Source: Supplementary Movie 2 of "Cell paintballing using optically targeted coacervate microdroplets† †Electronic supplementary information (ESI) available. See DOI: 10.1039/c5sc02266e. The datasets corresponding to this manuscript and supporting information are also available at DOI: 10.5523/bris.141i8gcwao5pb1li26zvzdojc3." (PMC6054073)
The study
The authors make coacervate microdroplets, membrane-free droplets formed from ATP and the cationic polymer PDDA, typically 2–3 µm wide. They move them with holographic optical tweezers (1064 nm laser) towards chosen places on single adherent human mesenchymal stem cells, in HEPES buffer with calcium chloride, pH 8.

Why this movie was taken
It probably serves as the comparison without cargo, using droplets of ATP and PDDA only. File order points to this movie; the similar Movie 1, with droplets carrying the fluorescent protein eGFP, cannot be excluded. Single bright-field view, 100× oil objective, no fluorescence. The purple circle drawn on the image marks the optical trap. A motorised stage is used to manoeuvre droplets relative to the cell, so the whole field can shift while the circle stays put. Videos were captured at about 400 frames per second; playback speed is not stated, and no clock or scale bar is visible in the first and last frames.

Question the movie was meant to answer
What happens, if anything, to the droplets and the cell edge when trapped droplets without cargo are brought to the cell?

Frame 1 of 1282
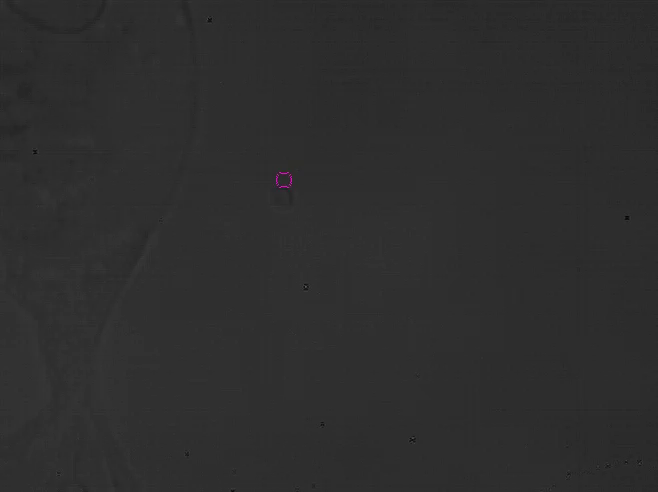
A human mesenchymal stem cell lies spread on the substrate, its plasma membrane pressed outward by a contractile actin cortex and held by adhesions. Its broad body narrows to a stalk that fans out again into fine lines, probably an adherent process under tension. The smooth, gently bowed margin between them shows no obvious ruffles or blebs, so the edge looks quiet, although the low bright-field contrast, which comes only from refractive-index differences, would hide thin lamellipodia. A rounded contour within the broad part may be the nucleus, but I can't confirm that.

The other partner is the coacervate: ATP's negative phosphates bind the positively charged PDDA, and the mixture condenses into a water-rich liquid droplet with no membrane. Because it is denser optically than the buffer, the laser can hold it. Cell surfaces carry negatively charged glycans and lipids, so excess PDDA could make a droplet stick, wet or disturb the membrane; released ATP could also activate purinergic receptors. The experiment asks whether contact alone, without cargo, does any of this.

For now the two are apart. The trap sits in the medium, clear of the cell margin, with only a faint smudge beside it that may be a droplet, so this is the state before contact.

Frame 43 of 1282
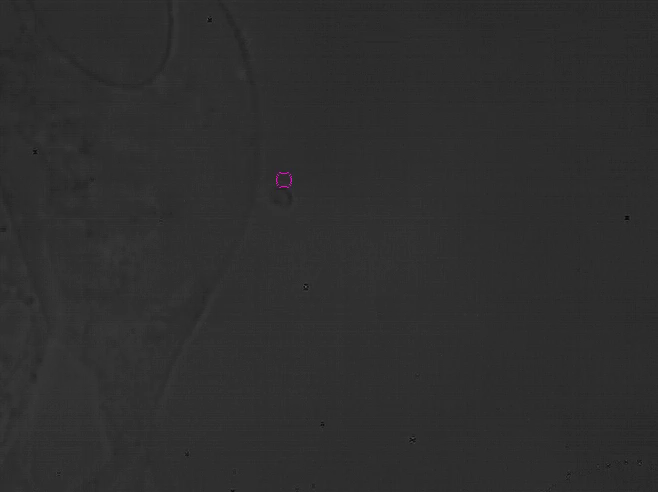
The cell is being carried to the droplet and is not reaching for it. Its margin, internal contours and narrowing stalk all shift together, slowly at first and then faster, which is stage movement; a lamellipodium would advance the edge relative to the cell's interior. The rounded body beside the trap mark, only a smudge in my first note, keeps its place while the cell moves, so it is very probably the trapped coacervate. Its offset from the mark is the same before and during the move, so the offset reflects how the mark was drawn, not drag pulling the droplet from the trap.

The droplet stays compact and roughly round as buffer flows past, as expected if interfacial tension holds this membrane-free liquid together. A thin gap of medium, about one droplet width, still separates it from the membrane, and the nearby edge shows no bulge or retraction. The large smooth contour, now more exposed within granular cytoplasm, fits a nucleus better than before.

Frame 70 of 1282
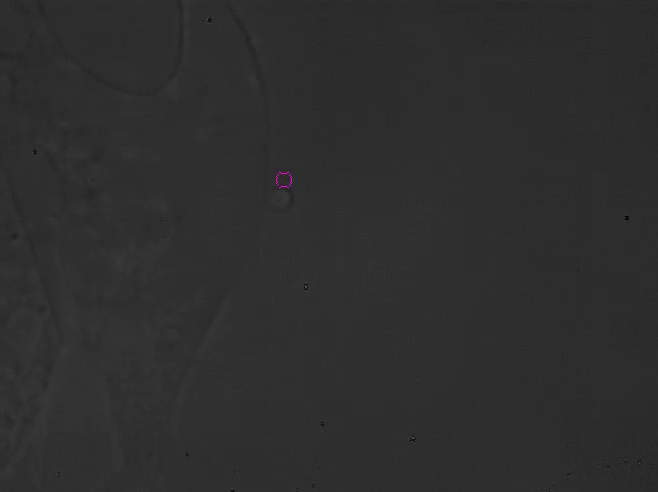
The membrane and the coacervate are now brought almost together, but neither has visibly responded. The cell moves a little nearer, pauses, then steps closer again, with its margin, granules and probable nucleus moving as a unit, so the stage is still doing the work. The gap has shrunk from nearly a droplet width to a small fraction of one. Contact can't be established, because the margin beside the droplet is too faint to trace.

The droplet darkens, fades and then shows a pale centre with a dark rim. Bright-field contrast reverses with focus, so this probably reflects a change in height relative to the focal plane, not altered composition or uptake. Its small sideways wobble fits thermal motion in the optical trap. It stays compact, with no spreading film or neck toward the membrane, so adhesion or wetting by PDDA is not yet evident. The cell edge shows no obvious bleb or retraction, though a brief purinergic calcium response would be invisible here.

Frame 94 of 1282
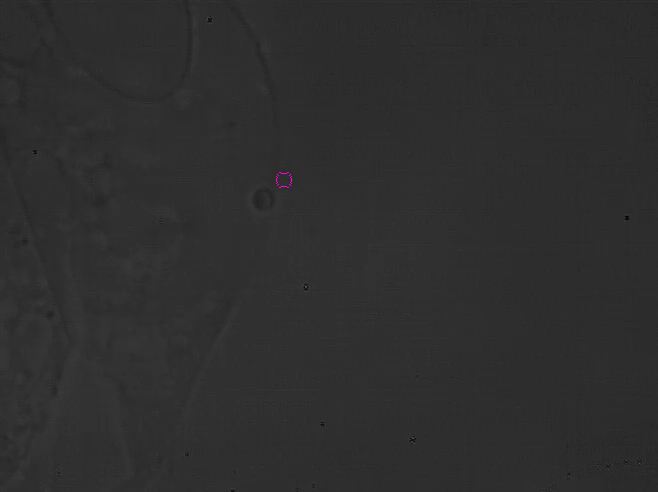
The coacervate has now probably been captured by the cell: between two closely spaced moments it jumps inward by nearly its own width and lies just inside the projected margin. The cell steps outward at about the same time, so stage motion accounts for only part of the crossing. The droplet moves the opposite way to the cell, so it was not simply carried by it. Its trap mark stays where it was, and until now the droplet had kept a constant offset from that mark while the cell moved, so re-steering of the trap is the less likely cause. In the study's companion movies, too, droplets leave a stationary mark on reaching a cell and then travel with it. Capture by the surface, perhaps through PDDA binding negatively charged glycans, fits best.

Before the jump the droplet repeatedly fades and reverses contrast while the cell changes little, suggesting shifts in height at the membrane. It then settles into a sharper, dark, still round body. That fits a droplet merging with or resting on thin peripheral cytoplasm; such an abrupt step is unlikely to be engulfment, and overlap doesn't prove entry. The visible margin shows no clear bleb, cup or retraction, though it is too faint beside the droplet to exclude local bending.

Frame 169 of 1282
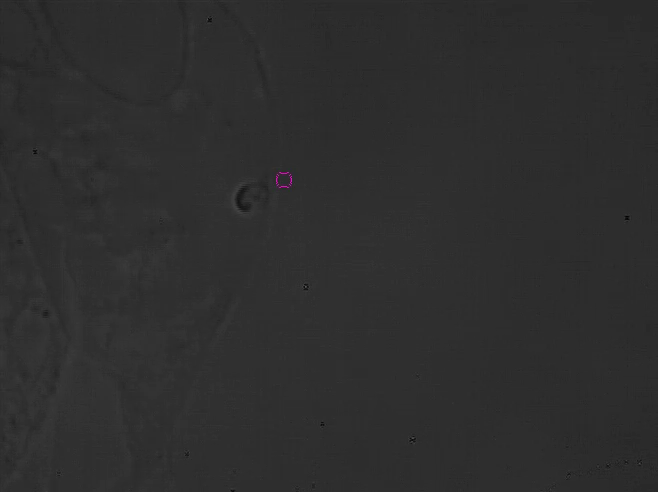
The coacervate now looks engaged with the cell, and may be starting to wet its surface. Its inward side, the one facing the cell interior, advances quickly at first and then slows almost to a stop. Its outer side, near the cell margin, barely shifts. The round droplet becomes a broader, lopsided body with a dark crescent on the inward side and a paler part behind. Decelerating spread is what I'd expect of a membrane-free liquid adhering to a negatively charged surface through PDDA, with viscosity and interfacial tension limiting it. A rise or tilt through the focal plane could give a similar outline, so spreading is not proven. Pull from the trap is a poor explanation, because the body moves away from the fixed trap mark and now lies about one and a half droplet widths from where the trap held it.

The cell may be responding as well. The distance between the nucleus and the stalk was steady before the droplet crossed the margin; now it shortens slightly, by about 2%, as the lower margin draws in and the nucleus edges toward the stalk. The timing fits a contractile response to contact, although laser light or the stage move could also trigger it. The rest of the drift is shared and small.

No bleb or cup appears at the visible edge, and nothing demonstrates uptake.

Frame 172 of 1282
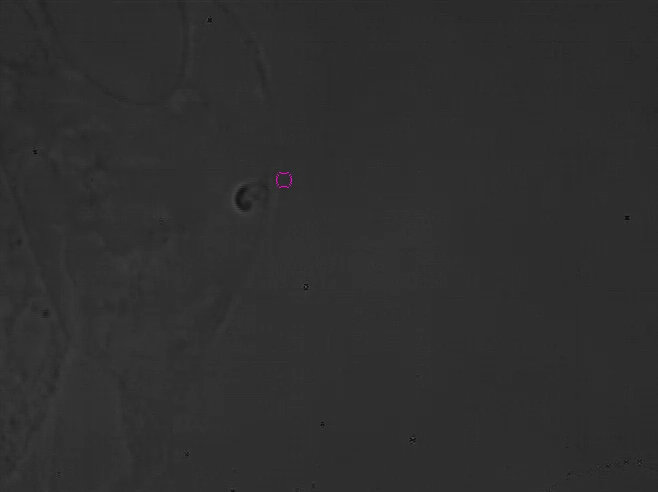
The coacervate and the cell hold the arrangement they had just reached, with no visible change over these few frames. The droplet keeps its dark inward crescent and paler outer part without advancing, rounding up or drifting, so whatever moved its inward side has paused. That fits a liquid body held by adhesion to the cell; the trap, still marked more than a droplet width away, is unlikely to be holding it there. The interval is too short to call it an equilibrium contact shape or to rule out slow wetting.

The cell margin can be followed faintly past the droplet's outer side, still smooth, with no bleb, cup or retraction. The probable nucleus and the margin also keep their places, so the stage is essentially still. The cytoplasmic granules look softer, but so does fine texture across the whole field, which points to video compression, not a cell response. Uptake remains unsupported.

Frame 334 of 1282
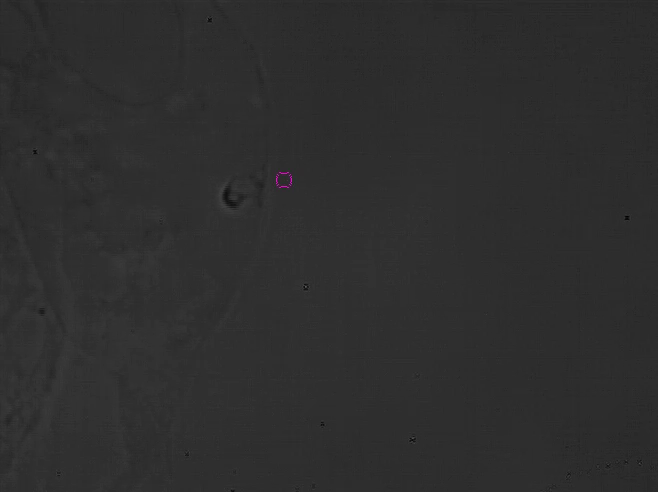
The coacervate is still creeping over the cell toward its interior and slowing as it goes, so the pause I described last time was just too short an interval to show this movement. Its inward face advances about three times as far as the cytoplasmic granules drift, while its outer side, near the margin, moves little more than they do. The body therefore lengthens, by roughly a fifth. Slowing elongation again fits a viscous liquid wetting the membrane, probably through PDDA binding negatively charged glycans. Progressive tilting remains possible; trap pull does not explain it, since the creep carries the body away from the fixed trap mark.

The outer part now carries a dark contour beside the cell margin, separate from the inward crescent. It could be the droplet's trailing edge or the slightly bent or thickened membrane it touches; no second droplet has been seen to arrive. The nuclear outline has faded meanwhile, so a small focus change may have brought it out.

The cell drifts slightly sideways as a whole, but not rigidly: the stalk end and lower margin move a little toward the nucleus, so the slow shortening that followed contact continues. The margin stays smooth, without a bleb. Nothing yet shows uptake.

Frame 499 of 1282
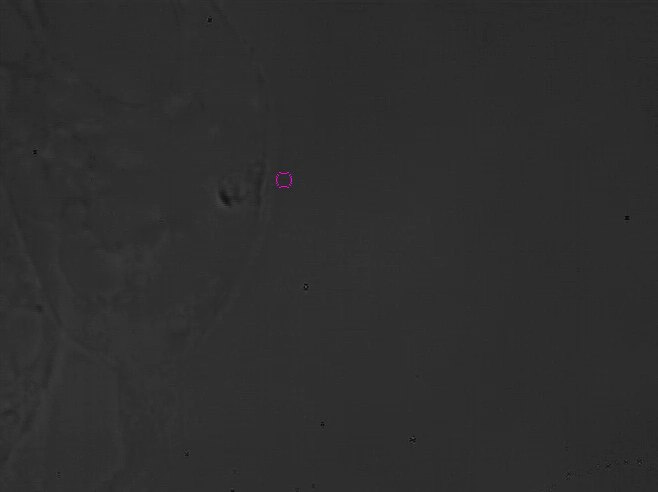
The coacervate now appears to sit on the cell and move with it, its independent creep inward nearly over. Its inward edge shifts only about as far as the cytoplasmic granules and margin, which drift slowly in the same direction. This shared motion strengthens the case for attachment, because a droplet held by a stationary trap should lag behind the cell; the trap mark has not moved and now lies more than two droplet widths from the body.

The droplet's strong inward crescent gradually weakens and its ring-like outline breaks up, while the separate dark contour by the margin persists and looks longer. A liquid flattening as PDDA binds the membrane would lose optical thickness in this way. However, the probable nuclear outline fades too, while a thin boundary near the stalk sharpens, so a focus shift probably explains part of the change. Dissolution or sinking into the cell would look similar, so uptake isn't shown.

The nearby margin remains smooth, with no clear bleb or cup. Farther along, the stalk end and lower margin again move toward the nucleus while the nucleus hardly shifts. The cell is therefore slowly shortening, and not merely being carried by the stage.

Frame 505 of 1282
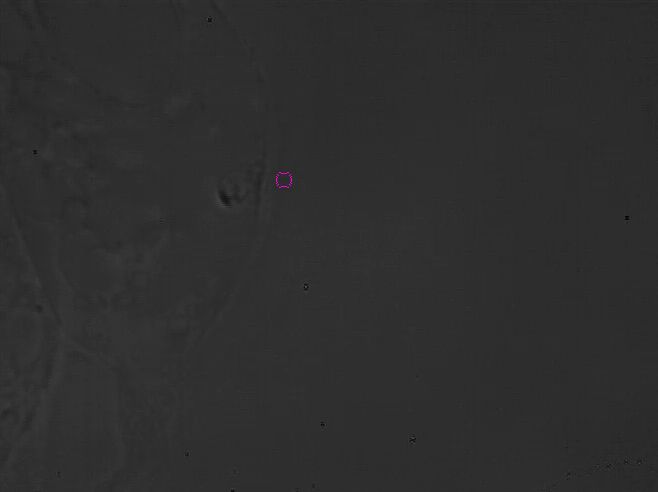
The coacervate and the cell show no lasting change over these few frames: the inward dark crescent, the contour beside the margin, the cytoplasmic granules and the stalk all keep their relative positions. The droplet therefore remains held on or against the cell, most simply by adhesion, since the trap mark stays more than two droplet widths away. The cell hardly moves, so this interval adds no further test of attachment.

The droplet's faint rim briefly looks more complete, then patchy again. Such reversible flicker probably comes from tiny height fluctuations or compression, and it weakens my earlier suggestion that the broken ring marks flattening. A liquid spreading as PDDA binds the membrane should not regain its rim so quickly.

The margin still shows no bleb, cup or retraction. Cortical actin remodelling usually takes seconds or longer, so if these frames span only milliseconds, as the capture rate might imply, the quiet edge says little about a slower response.

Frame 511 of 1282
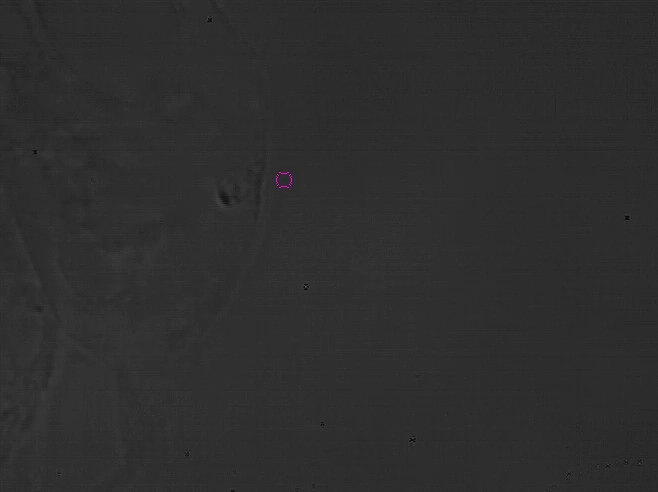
The coacervate and the cell hold the same arrangement, with no visible event over these few frames. The droplet's dark inward crescent stays at the same distance from the margin, the granules and the stalk, so it neither advances toward the cell interior, rounds up nor detaches. Adhesion, probably through PDDA, is the simplest reason it stays there, away from the trap mark.

The dark contour on the droplet's outer side runs parallel to the cell margin and follows its gentle curve. That makes the cell's own edge, perhaps slightly thickened or bent, a somewhat better candidate than the droplet's trailing rim. It looks smoother than before, but fine texture softens across the whole field at the same moment, so this is probably compression and not membrane remodelling.

The margin shows no bleb, cup or retraction, and uptake remains unsupported.

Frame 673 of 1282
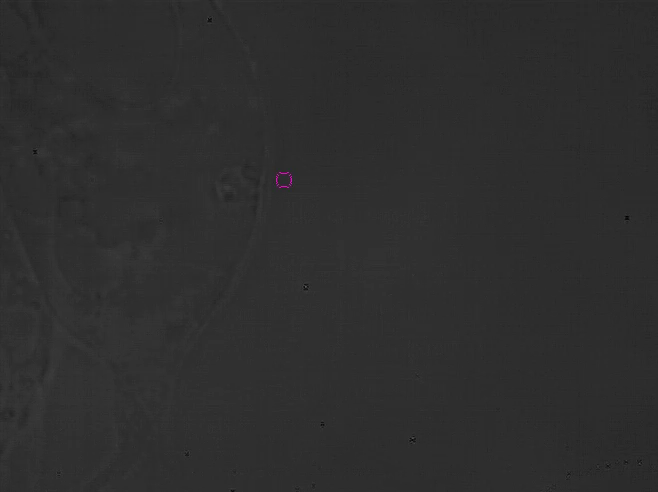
The coacervate stays against the cell but loses its strong optical signature. Its dark inward crescent fades early in the interval and then the body stays a pale, uneven patch of small rounded contours. The patch keeps roughly the same footprint and place beside the margin, so the droplet hasn't detached or moved further inward. A liquid of fixed volume that thins by wetting should widen, and no widening is evident here, so simple flattening is not well supported.

A focus change probably contributes, because the cell margin and stalk boundaries sharpen and the smooth, probably nuclear contour reappears. Internal vacuoles, partial mixing with the surface coat, or ATP and PDDA loss could also make the patch uneven; sinking inward isn't excluded, but uptake isn't shown.

The dark line by the droplet now runs more continuously into the sharpened margin, which strengthens the reading that it is the cell's own edge. There is no bleb or cup, but the stalk end and lower margin move a few percent closer to the nucleus, which keeps its place along the cell's long axis, so the slow shortening of the cell goes on.

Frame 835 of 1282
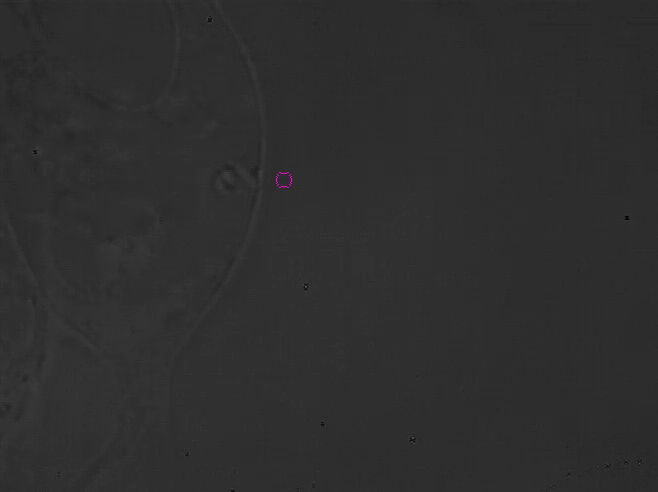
The coacervate material stays at the cell periphery but now resolves into distinct parts. First it remains a mottled patch; then a compact, round body with a pale centre and dark rim emerges on the side toward the cell interior, a smaller dark spot lies just inside the margin, and a pale oblique band runs between them. Only one droplet has been seen to arrive, so this is more likely one body that has become internally divided, or one droplet with a residual neck, than two droplets. A well-defined round contour also argues against loss by dissolution, and fits interfacial tension still holding the liquid together.

The whole margin sharpens over the same interval, so a focus change probably reveals much of this structure. The smooth contour opposite the stalk is now as crisp as the margin and encloses featureless space, as the nucleus does in a companion movie of the same cell type, so nucleus remains its best reading.

The cell body is drawing in more quickly: the stalk end moves toward the nucleus by about a quarter of a droplet width and the lower margin by more, while the nucleus stays put. This looks like retraction and not stage drift. The margin beside the droplet shows no bleb or cup, and bright-field overlap still can't show whether the droplet is on, under or inside the cell.

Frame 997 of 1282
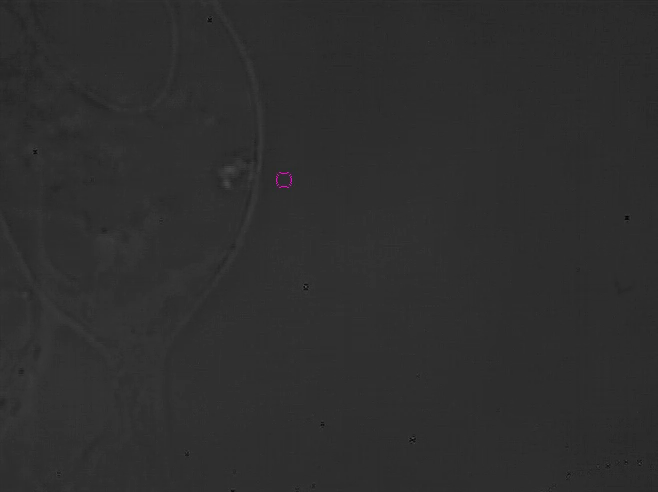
The coacervate material stays lodged at the cell periphery, still separable from the margin, while its optical appearance gradually inverts. The dark-rimmed, pale-centred body gives way to a cluster of small pale spots, and the dark spot just inside the margin fades to a faint pale mark. The margin and the nuclear outline also brighten, so a change in height or focus is the likeliest cause. The clean ring I took as evidence of an intact droplet therefore depends on focal position. Internal vacuoles or breakup of the ATP–PDDA liquid could also produce a lumpy cluster, but neither is shown.

The cell is visibly retracting. The stalk end, lower cytoplasm and lower margin move toward the nucleus by roughly a third to half of a droplet width, the granules nearer the nucleus move less, and the nucleus hardly moves along that axis. Stage drift would carry all of them equally, so the cell body is shortening, probably by actomyosin contraction or loss of adhesion at the stalk. The droplet moves with the nearby cytoplasm only partly, which neither confirms firm attachment nor shows uptake. The margin beside it stays smooth, without a bleb or cup.

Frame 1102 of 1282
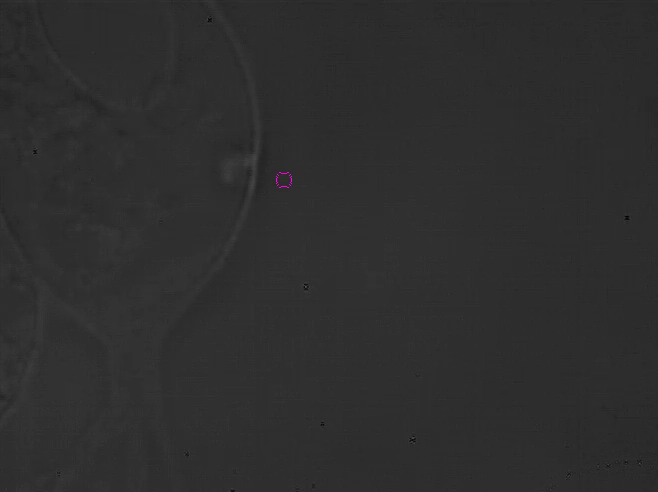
The coacervate material remains at the cell periphery and now looks joined to the margin, although a change of focus could produce this link. Its cluster of small pale spots holds at first, then blurs into one diffuse patch, while a pale band from it meets a brightened stretch of the cell edge. A liquid bridge, with PDDA anchoring ATP-rich material to the negatively charged surface, would look like this, but so would overlapping blur from separate structures.

Over the same period the cytoplasmic granules soften, the stalk's borders become clearer, and the nuclear contour gains one flank as the other fades. Refocusing through structures at different heights explains this better than coalescence within the droplet. The loss of the spots therefore doesn't show dissolution or uptake.

The cell keeps shortening: the stalk end, lower cytoplasm and lower margin move toward the nucleus by about a third of a droplet width or more, while the nucleus stays in place, and the body now looks rounder above a narrower stalk. Refocusing may exaggerate the amount, but stage drift would not produce such a gradient. The droplet stays beside the margin, and the edge keeps its smooth curve where the band meets it, with no visible bleb or cup.

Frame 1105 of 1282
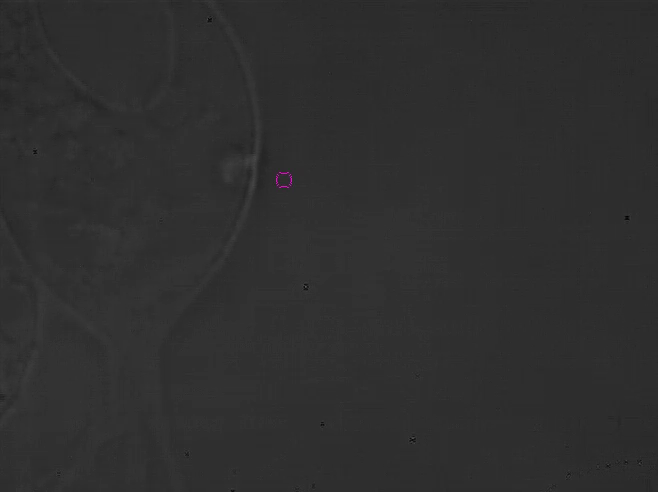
The coacervate and the cell show no real change over these three frames: the ATP–PDDA material stays just inside the projected margin, with the pale band still reaching the edge. The main patch looks slightly rounder, but the margin, stalk and cytoplasmic granules keep their places while faint detail is redrawn across the whole field, so this is probably a video compression refresh and not interfacial tension rounding up the liquid. The band survives that refresh, so it is unlikely to be only a compression artefact, yet it could still be a liquid bridge or overlapping blurred structures.

The smooth contour opposite the stalk now shows both flanks meeting in a rounded end, so the fading of one flank that I put down to refocusing was probably partly compression. The rounded, complete end fits the nucleus.

The margin beside the droplet shows no bleb, cup or retraction, and such a short interval says nothing about slower uptake.

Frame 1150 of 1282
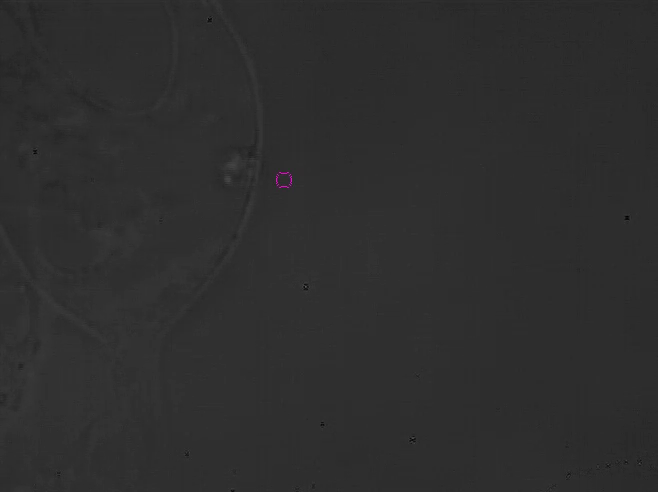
The coacervate material stays at the cell periphery, and the pale bridge that seemed to join it to the margin breaks up. The single diffuse patch first resolves into two pale spots, then into a small cluster, with fine dark and pale marks between it and the edge. Because the spots return, their earlier blurring was not permanent coalescence or dissolution. The bridge was therefore more likely overlapping blur than a liquid neck, though adhesion through PDDA remains possible.

The cell shows the same focus change: the stalk's borders fade, the margin becomes a double line, and cytoplasmic detail emerges. A smooth arc in the broad body near the stalk, visible earlier and then blurred, comes back with a few dark specks beside it that come and go. It bounds granular cytoplasm, so it is a poorer candidate for the nuclear boundary than the featureless contour opposite the stalk.

The shortening of the cell body has largely paused: the stalk end and lower margin hardly move here. The margin's doubling extends well beyond the droplet, so it is probably optical and not local membrane bending. No bleb or cup appears, and uptake remains unproven.

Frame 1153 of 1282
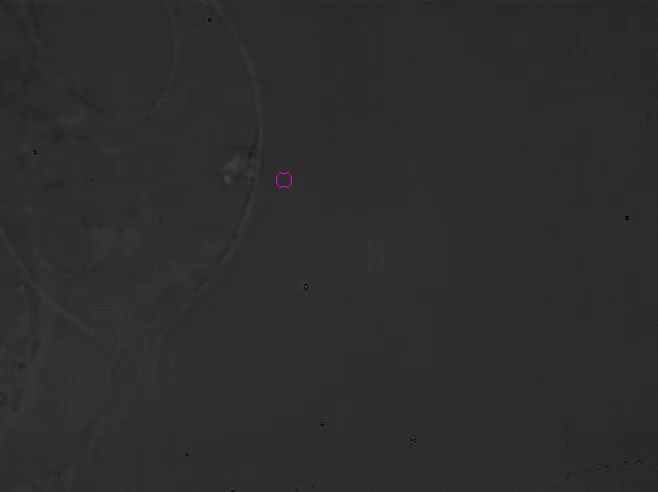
The coacervate and the cell keep the same arrangement over these three frames, with no visible biological event. The small cluster of pale spots stays just inside the margin, with the fine dark marks still between it and the edge. The ATP–PDDA material is therefore neither detaching nor advancing, and adhesion is the simplest explanation, because the trap mark lies about two droplet widths from where it would have to be to hold the material.

The margin's double line weakens below the droplet, and the rounded end of the nuclear contour fades along with the fine cytoplasmic detail. The cell outline doesn't move, and even the empty medium changes texture, so this is most likely video compression, not membrane or organelle remodelling. The doubling I put down to focus may therefore be partly compression, as may the weakening of the faint arc near the stalk.

No bleb, cup or retraction appears beside the droplet, but so short an interval says little about slow wetting or uptake.

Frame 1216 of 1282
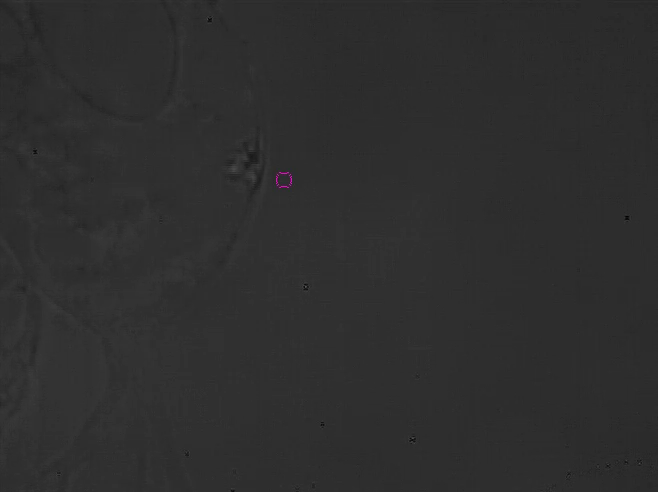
The coacervate material stays lodged against the cell edge, and its cluster gradually regains internal contrast, with dark patches growing between the pale spots. The cluster keeps nearly the same footprint, so this isn't wetting, dissolution or inward transport. Focus is probably shifting, since most of the bright margin fades while the stalk's borders and the nuclear contour become thin and dark. The repeated return of small spots makes vacuoles or other inclusions within the ATP–PDDA liquid more plausible than one uniform drop; in a companion movie, single droplets also become dark-rimmed bodies with inclusions after joining a cell.

The margin beside the cluster behaves differently: a short dark stretch strengthens there while the edge on either side fades. Coacervate clinging along the membrane, or a locally thicker or raised edge, could cause this, as could the cluster's own diffraction fringe. The edge shows no definite bleb or cup, and uptake remains unproven.

The nuclear contour shifts toward the stalk by about a fifth of a droplet width while the stalk end hardly moves, so the space between them narrows further, although part of this shift may come from the outline changing from bright to dark with focus.

